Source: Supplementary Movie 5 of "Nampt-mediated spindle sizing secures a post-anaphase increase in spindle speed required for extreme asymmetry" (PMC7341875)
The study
The authors deplete Nampt, an enzyme of the NAD salvage pathway, in mouse oocytes by injecting a morpholino at the germinal vesicle stage. They film the first meiotic division live, and compare spindle behaviour and the division with oocytes injected with a control morpholino.

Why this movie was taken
It is the Nampt-depleted example (Figure 4g) in the analysis of spindle movement around anaphase; Supplementary Movie 4 is the mock-depleted counterpart. A single oocyte is shown. Green is SiR-tubulin, a live dye that labels the microtubules of the spindle; grey is brightfield. Chromosomes are not described as shown in this movie. The methods describe confocal stacks (50 µm deep, 3.5 µm steps) with fluorescence as a maximum projection, merged here with a single brightfield plane. Frames are 5 min apart, 9 in all; the printed clock is h:min relative to anaphase-onset, from 00:00 to 00:40. No scale bar is visible in the frames shown.

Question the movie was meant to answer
How does the spindle move after anaphase-onset in an oocyte depleted of Nampt, and how does the oocyte's outline change during this time?

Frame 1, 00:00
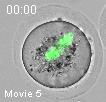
The mouse oocyte is entering anaphase of its first meiotic division, which must be highly unequal: half of each chromosome pair goes into a tiny polar body, while the egg keeps nearly all the cytoplasm. The spindle has no centrioles. In normal oocytes, actin-driven forces carry it from near the centre toward the cortex, and a second, formin-dependent push after anaphase onset drives one pole into the cortex, where the membrane bulges and the ring constricts (PMC6168559). Nampt makes NMN, the precursor of NAD, so its depletion tests whether this positioning depends on NAD supply, perhaps through energy metabolism or NAD-consuming enzymes.

Here SiR-tubulin shows a spindle a little over half as long as the oocyte is wide, with two microtubule-dense halves flanking a dimmer middle. The chromosomes probably occupy or are just leaving that region, though they are unlabelled. The spindle is aligned roughly along a radius and only partly off-centre: its outer pole stops short of the cortex by about an eighth of the oocyte's width, at least in projection, and its inner pole still reaches past the cell centre to the far side. Granular organelles crowd around it, probably including mitochondria, which are known to encircle this spindle (PMC6959240). The oocyte is still almost round inside its zona pellucida, with no polar body bulge, so the cortex has not visibly begun to deform.

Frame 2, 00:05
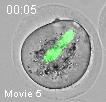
The spindle is elongating and the cortex has begun to respond, five minutes into anaphase. SiR-tubulin shows a longer spindle, by about 15% overall. Both poles move apart, the outer one somewhat farther than the inner, so elongation explains nearly all the movement and the spindle's midpoint has barely shifted. Sliding of antiparallel microtubules in the midzone probably drives this, separating the unlabelled chromosome sets. The gap between outer pole and cortex has not narrowed, because the cortex has moved outward at least as far as the pole; the spindle is not visibly anchored there.

The oocyte has lost its roundness: the membrane over the outer pole swells into a broad dome, and one flank, roughly level with the spindle's dimmer middle, has flattened. This probably reflects actomyosin contraction signalled from the midzone through RhoA, with a softer polar cortex yielding to pressure. The flattened flank is the one nearer the midzone, as expected if the signal weakens with distance. No furrow has cut in yet. With the midzone still deep in the cell, a plane set there would make an unusually large polar body.

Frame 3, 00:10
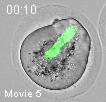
The spindle is now moving outward as a unit, having nearly stopped elongating. SiR-tubulin shows both poles shifted toward the bulge by about a twentieth of the oocyte's width, while spindle length barely changes. Dark organelle clusters beside it stay almost in place or slip slightly the other way, so the spindle is travelling through the cytoplasm rather than riding with a turning cell. The force is probably actin-based: filaments pushing behind the inner pole, as in the post-anaphase migration of normal oocytes (PMC6168559), or cortical contraction squeezing cytoplasm into the bulge. The spindle has narrowed and the dim middle has filled in, probably as midzone microtubules bundle between the separating chromosomes.

The bulge has grown taller and narrower, with a shallow notch on one shoulder and a straightened opposite flank, making the oocyte pear-shaped. This fits an early, uneven furrow. The cortex straight ahead of the outer pole has hardly advanced this time, so the pole gains on it, but a gap of about a tenth of the oocyte's width remains. The midzone is still deep in the cell, so the risk of an oversized polar body persists.

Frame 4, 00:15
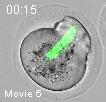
Cytokinesis has begun in earnest: the early, uneven furrow is now a clear indentation on both sides of the bulge, deeper on the shoulder that was notched at 00:10 and shallower on the opposite flank. A contracting actomyosin ring probably drives this, with one side ahead of the other. The leading side lies nearer the midzone, about two-thirds as far from it as the trailing flank was at 00:10; in mouse oocytes the timing of furrowing depends on midzone-to-cortex distance (PMC6168559). The two indentations are separated by roughly 60% of the oocyte's width, so the furrow is starting to enclose a very large polar body, as the deep spindle suggested it might.

SiR-tubulin shows that the outward run has paused. Neither pole moves measurably along the spindle axis, and the outer one still lies short of the cortex. A line between the indentations crosses the spindle's outer half nearly at right angles, somewhat cortical to its middle. The ring may therefore be placed by both midzone and cortical signals. The dark organelles drift slightly rearward and stay mainly on the egg side, while the bulge, with its lumpy, bleb-like membrane beside the deeper indentation, contains mostly clear cytoplasm apart from fine granules along the outer half-spindle.

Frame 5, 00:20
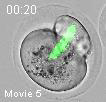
The contractile ring is drawing in, and the bulge is becoming a distinct, very large lobe. The leading side of the furrow has deepened into a sharp cleft pointing toward the spindle, while the opposite indentation has deepened less. The mouths of the two are still more than half an oocyte width apart. Actomyosin probably remains more active on the leading side. The lumpy membrane there has smoothed into a rounded lobe, as expected if blebs were absorbed by pressure or the cortex reassembled beneath them, while a pale, lumpy swelling has appeared inside the lobe beside the trailing indentation.

SiR-tubulin shows that the spindle has resumed its outward movement after the pause. Its midpoint advances by about 3% of the oocyte's width, with the inner pole moving more than the outer, so the spindle shortens slightly. The outer pole still falls short of the cortex. The furrow plane has shifted inward at the same time as the spindle came outward, so it now crosses near the spindle's middle rather than its outer half. This favours midzone control of the ring, as in normal oocytes, where the furrow cuts midway along the spindle (PMC6168559), so the spindle's depth probably sets the size of the polar body. The inner half tapers to a narrower pole, perhaps as polar microtubules disassemble.

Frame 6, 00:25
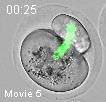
The contractile ring has closed most of the distance to the spindle, turning the bulge into a very large prospective polar body. The leading cleft now reaches the side of the spindle, and the trailing side has caught up, folding inward as a sharp crease. The lobe spans roughly two-thirds of the egg's width, but the spindle still runs through the neck, so the cells are not yet visibly separated.

SiR-tubulin shows the spindle clearly bent at the neck but only slightly shorter, by about 5%. Its middle and inner half have shifted away from the leading cleft, probably pushed by the uneven ring as it closes. The inner end has swung sideways and moved toward the neck, and has become blunt and patchy, so the taper at 00:20 did not persist. Because the whole spindle has lost little length, most of that movement is displacement rather than microtubule loss, although tilt could hide some change. The midpoint shifts outward again, partly through this bending. The outer pole still falls short of the cortex. Dark organelles remain mostly on the egg side, so the lobe is taking mainly clear cytoplasm, with a few fine granules beside the outer half-spindle.

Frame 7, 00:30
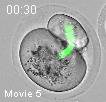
The ring is now squeezing the spindle's midzone, and the two half-spindles are folding around it. SiR-tubulin narrows clearly at the neck, where the bend has sharpened from roughly 25° to 60°. The leading furrow still advances farther than the trailing side, so it probably pushes the midzone sideways while the ends lag, making the halves pivot in opposite senses. The egg's organelle cloud does not turn with its half-spindle, so the fold is probably local to the neck. Most of the loss in pole-to-pole distance comes from this bending, as the length along the spindle changes little. The inner end moves toward the neck, and the outer pole is still short of the cortex.

On the leading side, the lobe has settled against the egg and the open cleft has closed into a line of apposed membranes. Small blebs appear at the trailing crease, perhaps where cortical tension is detaching membrane from actin. The lobe remains very large and mostly free of dark organelles. Microtubules still cross the neck, so abscission is not evident; the compacted midzone is probably becoming a midbody.

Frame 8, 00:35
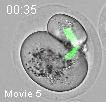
The ring has pushed the midzone farther toward the trailing flank, leaving the neck near one edge of the interface between egg and lobe. The leading furrow tip and the bend in the SiR-tubulin signal move together by about a twentieth of the oocyte's width, consistent with uneven ingression carrying the microtubule bundle along. Both half-spindles turn in the same sense, so the bend sharpens only slightly. The signal still runs up to the neck from both sides with no clear gap, though bright brightfield contrast on the lobe side hides its width there; a midbody is probably maturing, and abscission is not evident.

The outer end retreats, widening its gap from the lobe's cortex. This half never visibly anchored; its length is nearly unchanged, so it has been swung and carried with the neck rather than shortened. The inner half is slightly shorter, perhaps through disassembly or tilt. The egg's leading shoulder sinks slightly as its outline adjusts around the lobe, while the trailing crease tightens and its blebs enlarge. The lobe stays about as large as before, so its size now seems set. Granules become more conspicuous around its outer pole; finer ones already lay beside this half-spindle, so they were probably carried in with it, although a change of brightfield plane could make them stand out.

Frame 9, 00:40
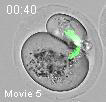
The egg and its oversized polar body still appear joined at the end of the movie, 40 minutes after anaphase onset. The leading furrow and the midzone move together slightly farther toward the trailing flank, so the neck now lies almost at the edge of the interface. SiR-tubulin meets the neck from both sides without a clear gap, so abscission is not evident, though bright contrast partly hides the lobe side. Only the outer half-spindle turns this time, by about 15°, to lie more nearly along the interface, while the inner one keeps its orientation; the bend is now close to a right angle. The outer half keeps its length and the inner half looks slightly shorter, probably through disassembly or tilt.

Blebs at the trailing crease enlarge into a rounded cluster, suggesting that membrane there is detaching from a strongly contracting cortex. The lobe keeps its size, about 60% of the egg's width, and granules near its outer cortex persist, making incomplete organelle exclusion more likely.

The outer pole never visibly reached the cortex. In this Nampt-depleted oocyte, the spindle began deep and moved outward in two modest steps, around 00:10 and 00:20, leaving the midzone deep when the ring closed, which probably set the large polar body. Attributing that to NAD loss needs the controls.

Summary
A mouse oocyte must divide very unequally in meiosis I. Normally, actin carries the spindle to the cortex and pushes it farther after anaphase onset, so the ring cuts at the midzone and releases a tiny polar body (PMC6168559). In this Nampt-depleted oocyte, anaphase began (00:00) with the spindle only partly off-centre, its outer pole about an eighth of the oocyte's width from the cortex. SiR-tubulin showed it elongating by about 15% by 00:05, then travelling outward as a unit by 00:10. It paused at 00:15 and advanced again at 00:20.

The cortex responded meanwhile: a dome formed over the outer pole at 00:05, the oocyte became pear-shaped at 00:10, and a furrow indented both sides at 00:15. The ring, probably actomyosin, closed unevenly, reaching the spindle by 00:25. It then bent the microtubule bundle and carried the midzone toward the trailing flank, while the half-spindles pivoted. By 00:40 a lobe about 60% of the egg's width lay against the egg, with no clear break in the microtubules at the neck. The ring thus appears to have cut near the spindle's middle, deep in the cell.

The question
After anaphase onset, the spindle elongates (00:05), then moves outward in two modest steps (00:10 and 00:20). Its midpoint travels about 8% of the oocyte's width by 00:20, and its outer pole never visibly meets the cortex. From 00:25 it bends strongly, while its length along the curve falls only slowly. The outline goes from round to domed, pear-shaped, then furrowed (00:15 to 00:20), ending as an egg with an oversized polar body.

The movie answers clearly for this oocyte's movement and shape, though projection can hide tilt and the single brightfield plane can mislead about lobe volume. In the mock-depleted counterpart, Supplementary Movie 4, the outer pole is already almost at the cortex at 00:00, and a small bulge fits closely over it by 00:05. Untreated oocytes move midzone and lagging pole by about 12% of their diameter during anaphase (PMC6168559). Here, then, the deep start may matter as much as the later movement. One oocyte per group cannot establish what depletion causes.

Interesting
First, the cortex bulged at 00:05 without visible pole contact, and the furrow plane crossed the spindle's outer half at 00:15 but near its middle at 00:20, because the spindle moved out while the furrow moved in. A chromatin signal such as Ran-GTP may act at a distance before the midzone takes over, although in normal oocytes sustained bulging depends on an intact spindle pushing the cortex (PMC6168559). I am moderately sure of the shift, less of the cause. Imaging chromosomes, active RhoA and myosin while disrupting the midzone would test it.

Second, one side of the furrow led throughout, leaving the neck near the interface's edge. The leading flank was nearer the midzone, by about a fifth at 00:00 and a third at 00:10, so distance from the midzone signal may explain the lead, with or without uneven myosin. I am confident of the asymmetry, but not that depletion causes it. Three-dimensional myosin imaging in both groups would tell.

Third, dark organelles stayed mostly in the egg despite the large lobe. Fine granules flanked the outer half-spindle from early on and became conspicuous around its outer end at 00:35. Retention may therefore be partly independent of spindle position. I am moderately sure, given the single plane. Labelling mitochondria and measuring whole-volume partitioning, with and without actin or microtubule disruption, would test this.

